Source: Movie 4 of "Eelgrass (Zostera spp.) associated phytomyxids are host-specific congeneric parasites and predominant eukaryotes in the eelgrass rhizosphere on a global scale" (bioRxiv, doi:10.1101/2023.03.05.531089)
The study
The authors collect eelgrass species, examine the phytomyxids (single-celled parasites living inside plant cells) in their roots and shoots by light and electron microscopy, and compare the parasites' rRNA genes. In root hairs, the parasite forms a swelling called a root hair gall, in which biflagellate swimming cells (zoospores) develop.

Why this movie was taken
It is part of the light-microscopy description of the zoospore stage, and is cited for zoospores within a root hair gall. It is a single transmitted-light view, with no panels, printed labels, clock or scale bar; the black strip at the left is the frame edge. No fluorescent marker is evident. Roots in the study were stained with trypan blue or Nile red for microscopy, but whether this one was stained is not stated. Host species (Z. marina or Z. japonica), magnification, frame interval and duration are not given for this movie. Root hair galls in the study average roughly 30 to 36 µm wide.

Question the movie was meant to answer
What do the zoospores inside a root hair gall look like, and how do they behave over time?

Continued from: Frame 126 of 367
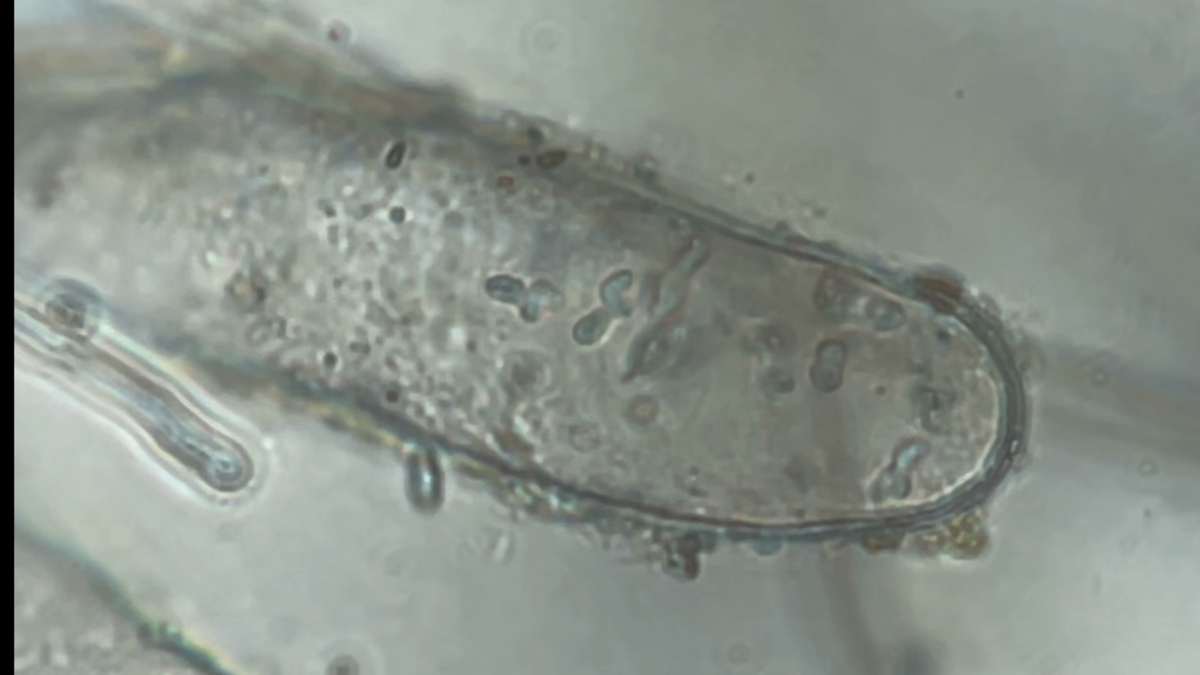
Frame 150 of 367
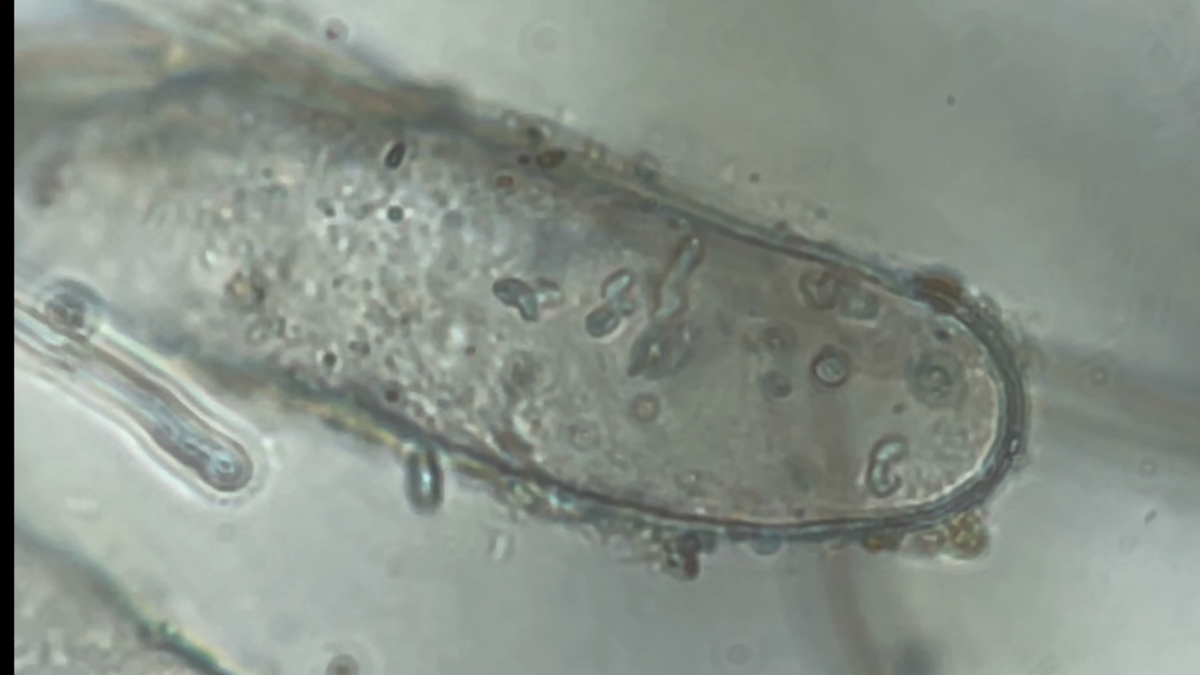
The zoospore-like cells keep switching between stretched and compact forms, and the figure-eight cell now undoes its waist. It fills out to a blunt oval by about frame 138, then shortens into a small, sharp-edged sphere by frame 150 without visibly splitting. That counts against division and favours reversible contraction of one wall-less cell, although the final ring could partly be a long cell turned end-on.

By the end wall, the two-lobed cell first becomes a club with a thinning tail, as if cytoplasm moves into its forward end; then, within the last four frames or so, it curls into a compact hook. This continuous sequence strengthens the one-cell reading. The ragged body beside it regains a rounded, ringed outline, so it had not broken down.

Bordering the granular region, the dumbbell folds its two lobes close together, shortening its outline. One cell bending at its neck or two paired cells drawing closer would both do this. The spindle broadens close to the long extension, with their connection unresolved. The small round body barely moves, and neither flagellar beating nor exit is evident.

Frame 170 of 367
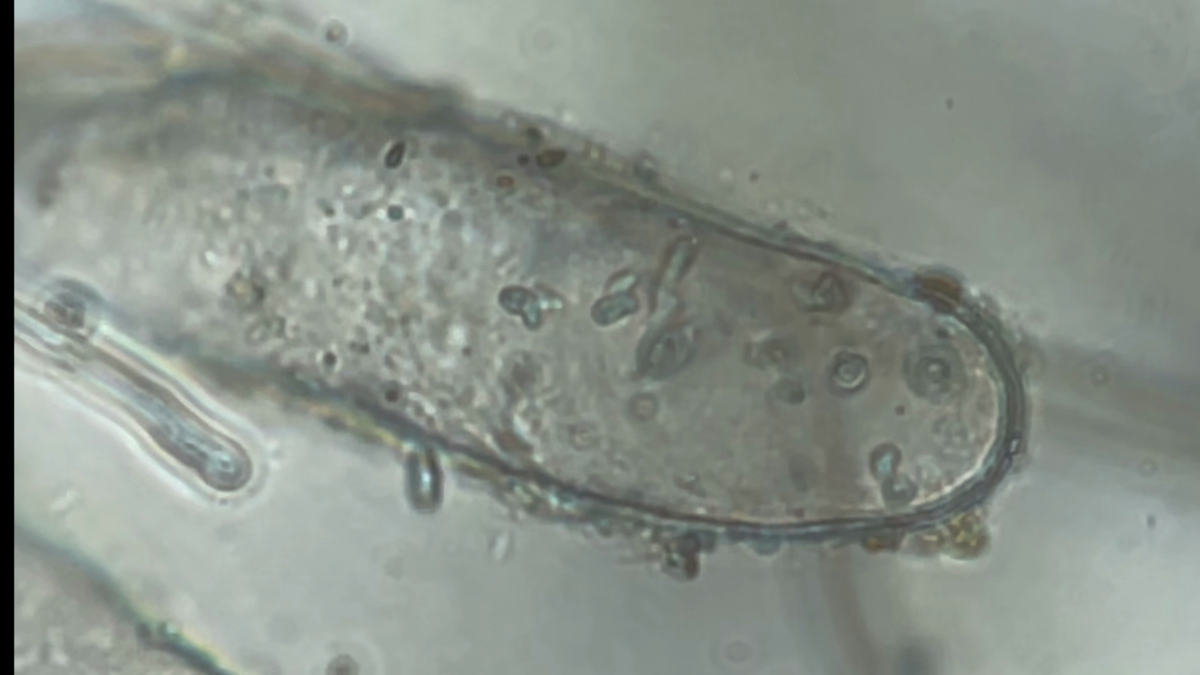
The zoospore-like cells go on contracting and re-extending inside the closed gall. The clearest compaction is near the gall's side wall, where an angular body and its oval neighbour close their gap by about frame 157, form one oval with a curved internal band, then end as a single compact, angular body. A two-lobed cell drawing itself in fits this; two cells overlapping would look similar, and fusion is not shown.

By the end wall, the hooked cell curls almost into a ring, then reopens in a different direction as an S and finally a waisted, two-lobed form. Its continuous outline again supports one flexible cell, with some rolling possible.

The cell that became a sphere stays round, which weakens the end-on explanation, and creeps about half its diameter toward the tip, mostly after frame 163. The ringed cell ahead of it and the small round body hold still, so general flow is unlikely. Flagella are still unresolved, so slow crawling or passive drift could explain the movement.

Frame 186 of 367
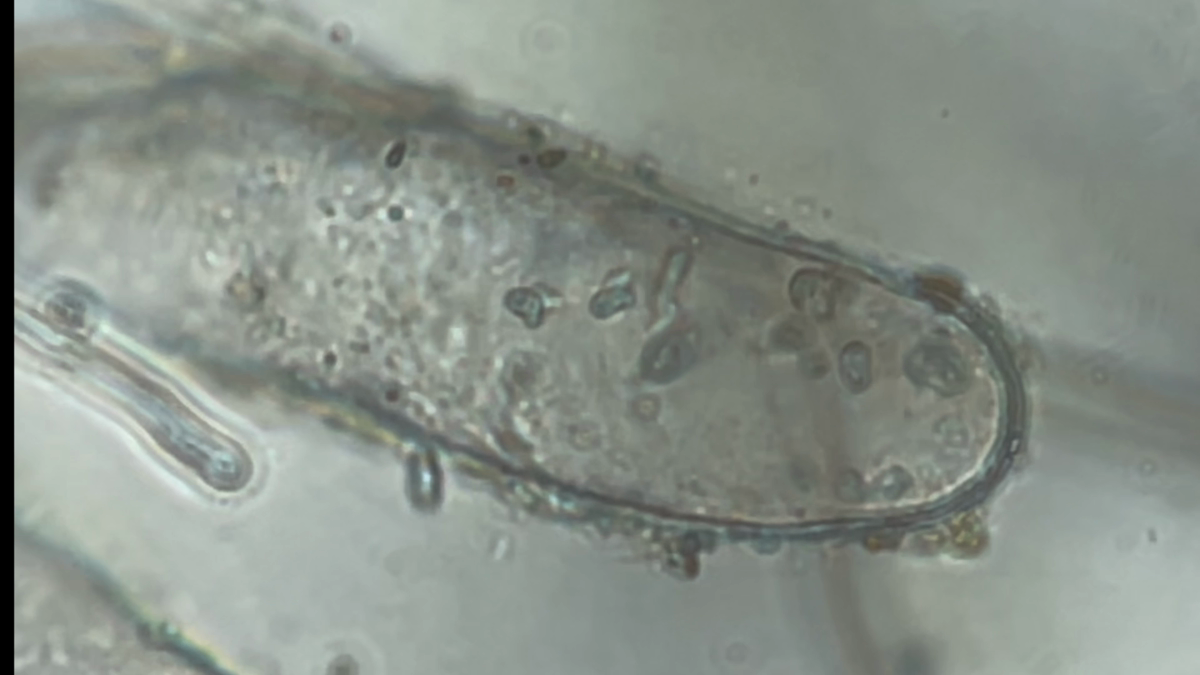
The zoospore-like cells keep remodelling inside the closed gall, and a pair behind the former sphere now gives the best evidence for hidden connections. Its two separate-looking bodies draw together, form one bent, dumbbell-like outline with a trailing arm by about frame 181, then look lobed and only loosely joined again. A flexible cell whose neck drifts in and out of focus fits this; two cells touching would look similar, and fusion is not shown.

By the end wall, the two-lobed cell lengthens, hooks, then appears as two bodies by frame 181. The rear one fades as the forward one becomes clearer. Separation is possible, but earlier apparent splits there were followed by rejoining.

The sphere abruptly becomes an upright oval by frame 178, so its rounding was reversible. Near the side wall, the compact body passes through wedge and ring forms into an arch, probably by bending and rolling. The small round body stays put, and no flagella are resolved.

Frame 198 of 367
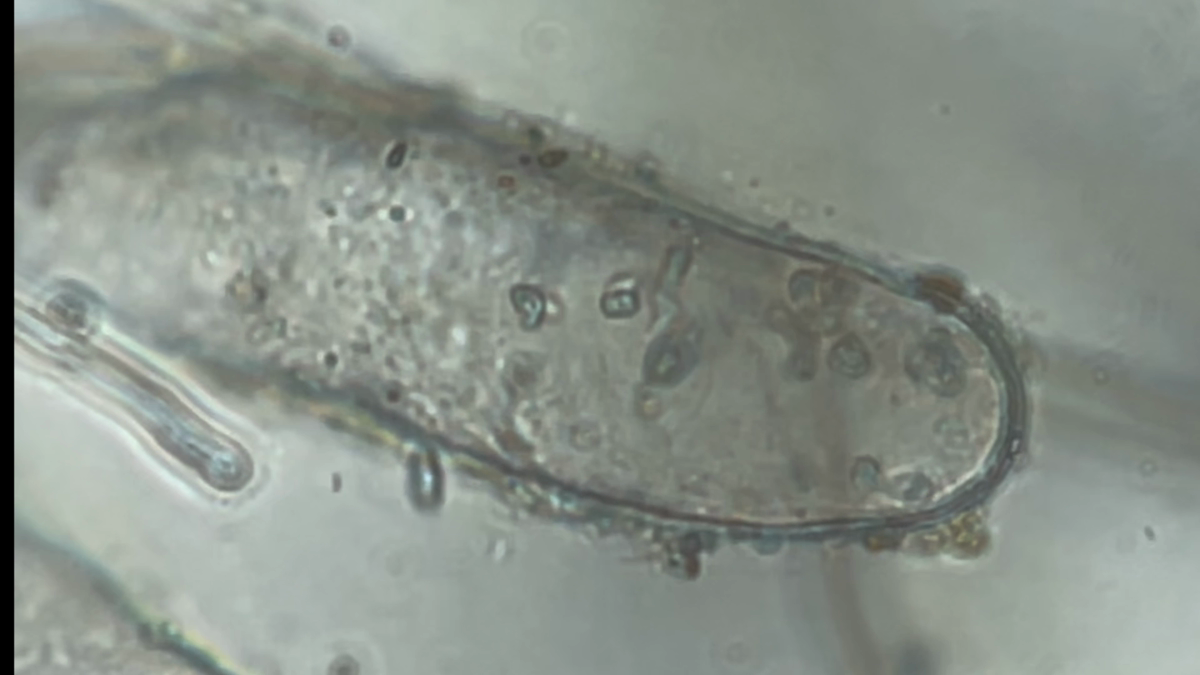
The zoospore-like cells keep rounding up and bending inside the closed gall, and the former sphere now reverses its last stretch. It stays an upright oval until about frame 192, then shortens into a rounder body without splitting, which again favours reversible contraction over division.

Just behind it, the separated pair regains a continuous, branched outline within about four frames. By frame 198 this outline seems to reach up to the arched cell near the side wall. The hidden-neck reading gains support, but neighbouring cells could simply be touching, and fusion is not shown.

By the end wall, both bodies sharpen and shift about half a body length toward the tip, still side by side. Bordering the granular region, the bridged pair and the dumbbell are by now far shorter than at the start, each a compact body with a pale lobe tucked beside it, and both become ring-like within the last two frames or so. One two-lobed cell drawing itself in, or two paired cells closing up, would fit, with refocusing contributing. The spindle, its extension and the small round body barely change, so general flow remains unlikely. Flagella remain unresolved.

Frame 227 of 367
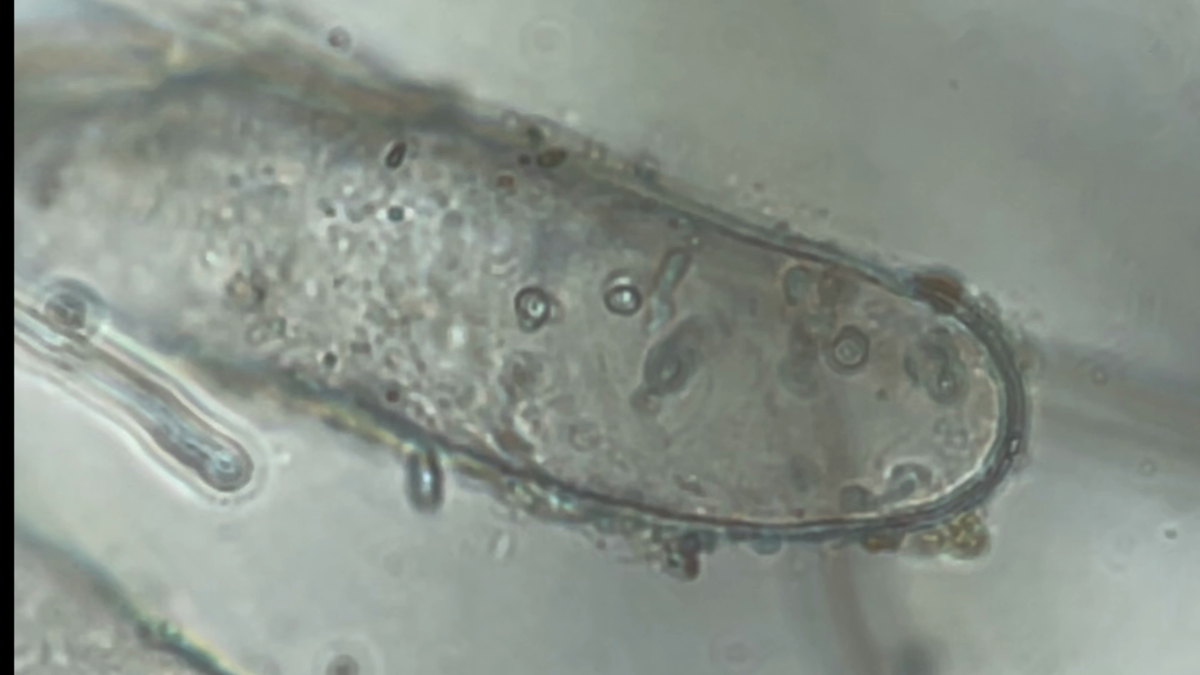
The zoospore-like cells keep contracting and re-extending inside the closed gall, and the two bodies by the end wall now show a link. The rear one rounds up by about frame 208 as a pale band joins it to its partner, and the pair looks like one long-necked cell until frame 217. Then, within ten frames, the rear lobe swings toward the side wall by more than its own width and fades, while the forward part becomes a bright-edged arch. A flexible cell bending out of focus fits this better than flow, though two attached cells could also pull apart this way.

Bordering the granular region, two cells stay angular, one briefly lengthening around frame 217, until both become round and ring-like by frame 227. Contraction is likely, with rolling possible. The former sphere stays mostly round.

Behind it, the branched outline fades to a pale blob, so its apparent reach to the arched cell was probably overlap or contact. The spindle barely changes. Flagella remain unresolved.

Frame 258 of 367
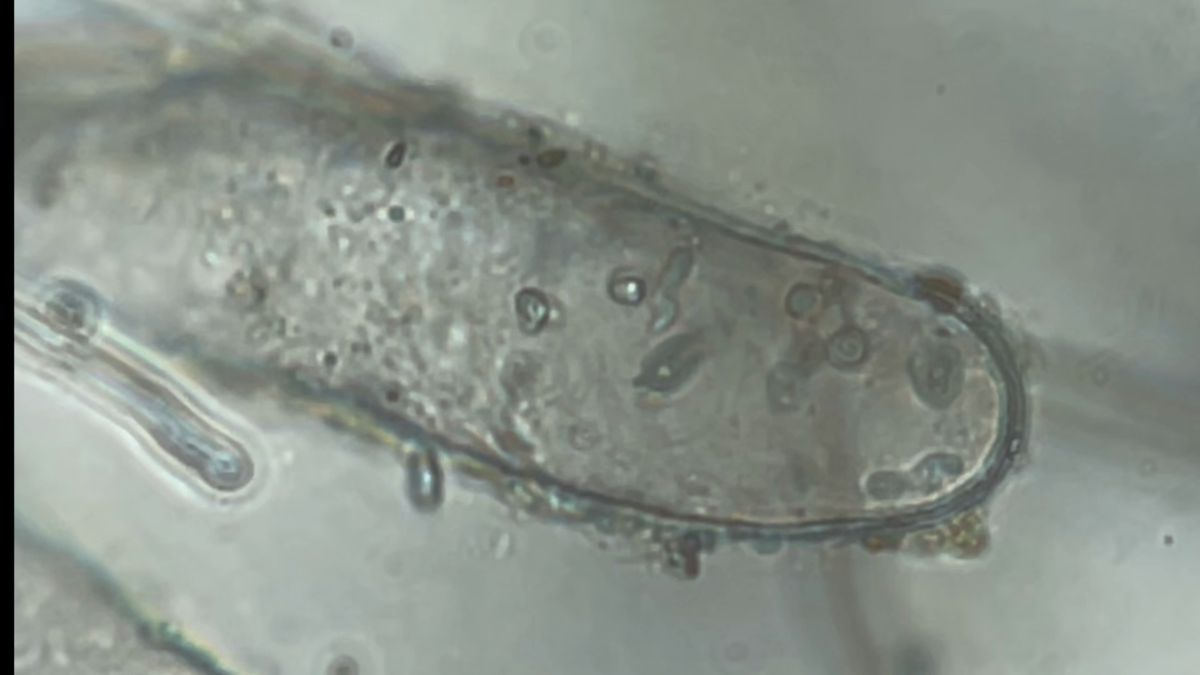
The zoospore-like cells keep reversing their shapes inside the closed gall, and the form by the end wall recovers the lobe it seemed to lose. Its pale rear lobe sharpens by about frame 237 and meets the arch by frame 243; the arch then relaxes into one lumpy, dumbbell-like outline. Bending out of focus therefore explains the earlier fading better than separation, though attached sisters remain possible.

The former sphere turns oval and tilted around frame 237, then is round again by frame 243, probably a brief contraction or a roll. The ringed cell nearest the tip fills out from an uneven, two-part shape into a broad oval. The spindle trades its blunt rear knob for a point, consistent with cytoplasm being drawn forward.

Behind the sphere, the pale blob regains a lobed outline, so it had not broken down; its links to neighbours remain uncertain. The two cells bordering the granular region now differ. The rear one becomes uneven and notched again, so its rounding was temporary. The one nearer the tip stays round, brightens at its centre, and loses most of the pale lobe beside it by about frame 258, through cytoplasm joining the round part or the lobe leaving focus. Most cells hold position, and flagella remain unresolved.

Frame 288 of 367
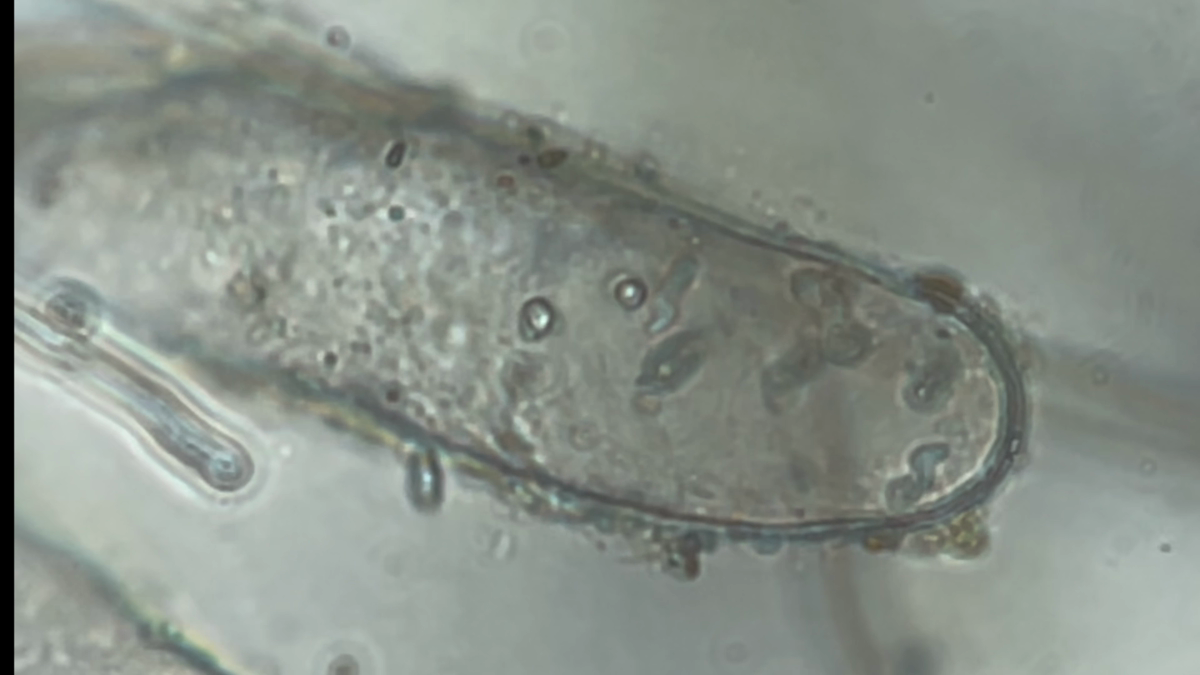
The zoospore-like cells keep contracting and stretching inside the closed gall. The cell nearest the tip draws its broad oval into a narrower, tilted body by about frame 268 and stays compact, so its earlier filling-out was reversible. By the end wall, the two-lobed cell's rear lobe turns faint around frame 268 as the forward lobe hooks. An almost continuous S-shaped outline then returns by frame 273, again favouring one bending cell over separation.

Near the side wall, the arched cell, now compact, stretches into a slender, waisted form at frame 278, recoils by frame 283, then broadens. In those last five frames the former sphere also loses its crisp ring, and a pale arm from the arched cell seems to meet it. Both may be flattening or changing depth; contact or a hidden link is possible, but fusion is not shown.

Bordering the granular region, the rear cell rounds up by about frame 273 into a body with a bright centre and its pale side lobe is no longer distinct, much as its neighbour had done. The neighbour stays round while a pale body reappears faintly at its side, so that partner had probably only left focus or been drawn in. The spindle and its extension barely move, so bulk flow is unlikely. Flagella remain unresolved.

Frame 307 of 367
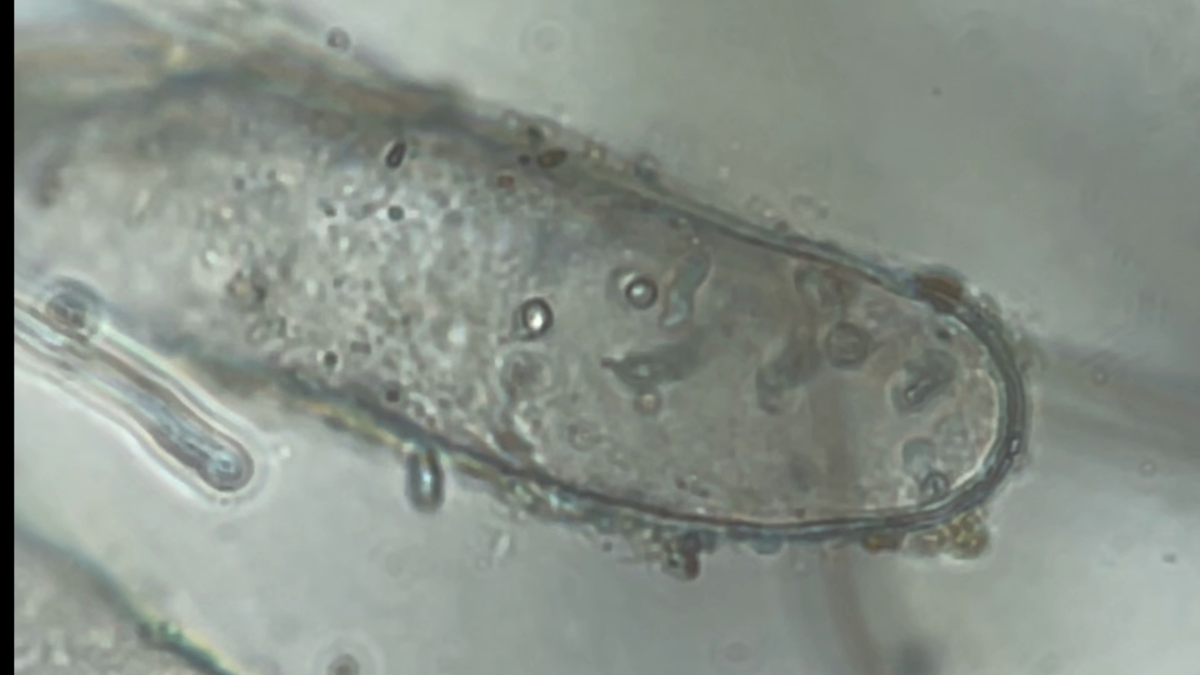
The spindle-shaped cell, quiet over the last interval, now rounds up and re-extends in a new direction. It shortens into a ring-like body by frame 301, then within six frames becomes a long form lying more along the gall, with a pointed rear reaching toward the granular region. Contraction of the cortex followed by protrusion of a wall-less cell would explain this, though rolling may add to it. The long extension beside it keeps its shape and place throughout, again favouring two separate bodies over one cell with a hidden neck.

By the end wall, the rear lobe fades by frame 294 and returns by frame 301 as part of a continuous dumbbell. By frame 307 a pale lobe sits beside a small, sharp ring at the wall, probably from bending through focus, though separation is possible.

The former sphere regains its ringed outline, but the side-wall cell stays arched with a pale arm still reaching the sphere's edge. The two are therefore probably separate cells in contact, with a link not excluded. Bordering the granular region, the pale body beside the tip-side round cell becomes more distinct. The small round body holds still; flagella remain unresolved.

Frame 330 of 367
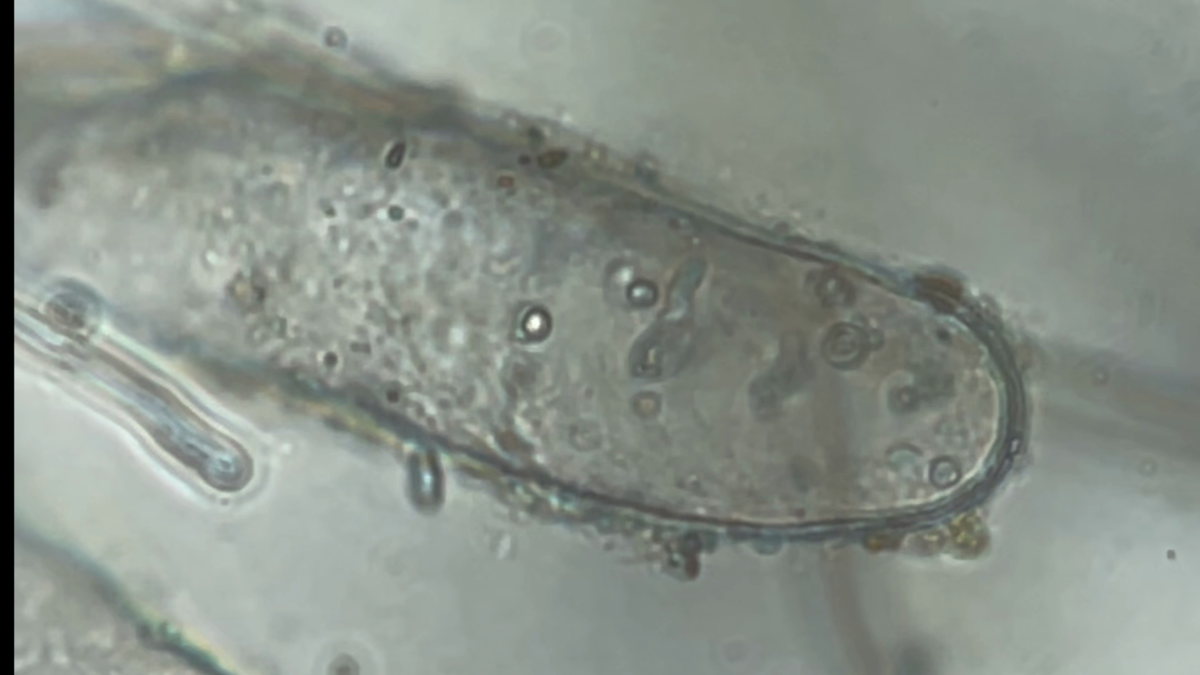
The zoospore-like cells keep stretching and recoiling inside the closed gall, and the spindle reverses its last extension. It draws into a compact body by about frame 315 and lengthens again by frame 319; by frame 330 it has pulled in its pointed rear and swung upright, so its front meets the long extension in a near-continuous outline. This alignment has now come and gone more than once, so my latest leaning toward two bodies was too firm: one cell with a flexible neck and two cells in repeated contact both remain possible.

By the end wall, the lobes form a dumbbell by frame 319. Its neck then thins and disappears as the forward lobe rounds up and shifts toward the wall, leaving a pale crescent behind. Separation is plausible, but similar gaps there have closed before.

The arched side-wall cell now shifts its bulk toward the tip. Between about frames 317 and 324 its rear lobe shrinks and draws back, while its pale arm slides along the former sphere; by frame 330 a small bud shows on the sphere's tip-facing side. The bud is probably the arm's tip seen past the sphere, though a protrusion of the sphere itself would look similar. The small round body holds position, and flagella remain unresolved.

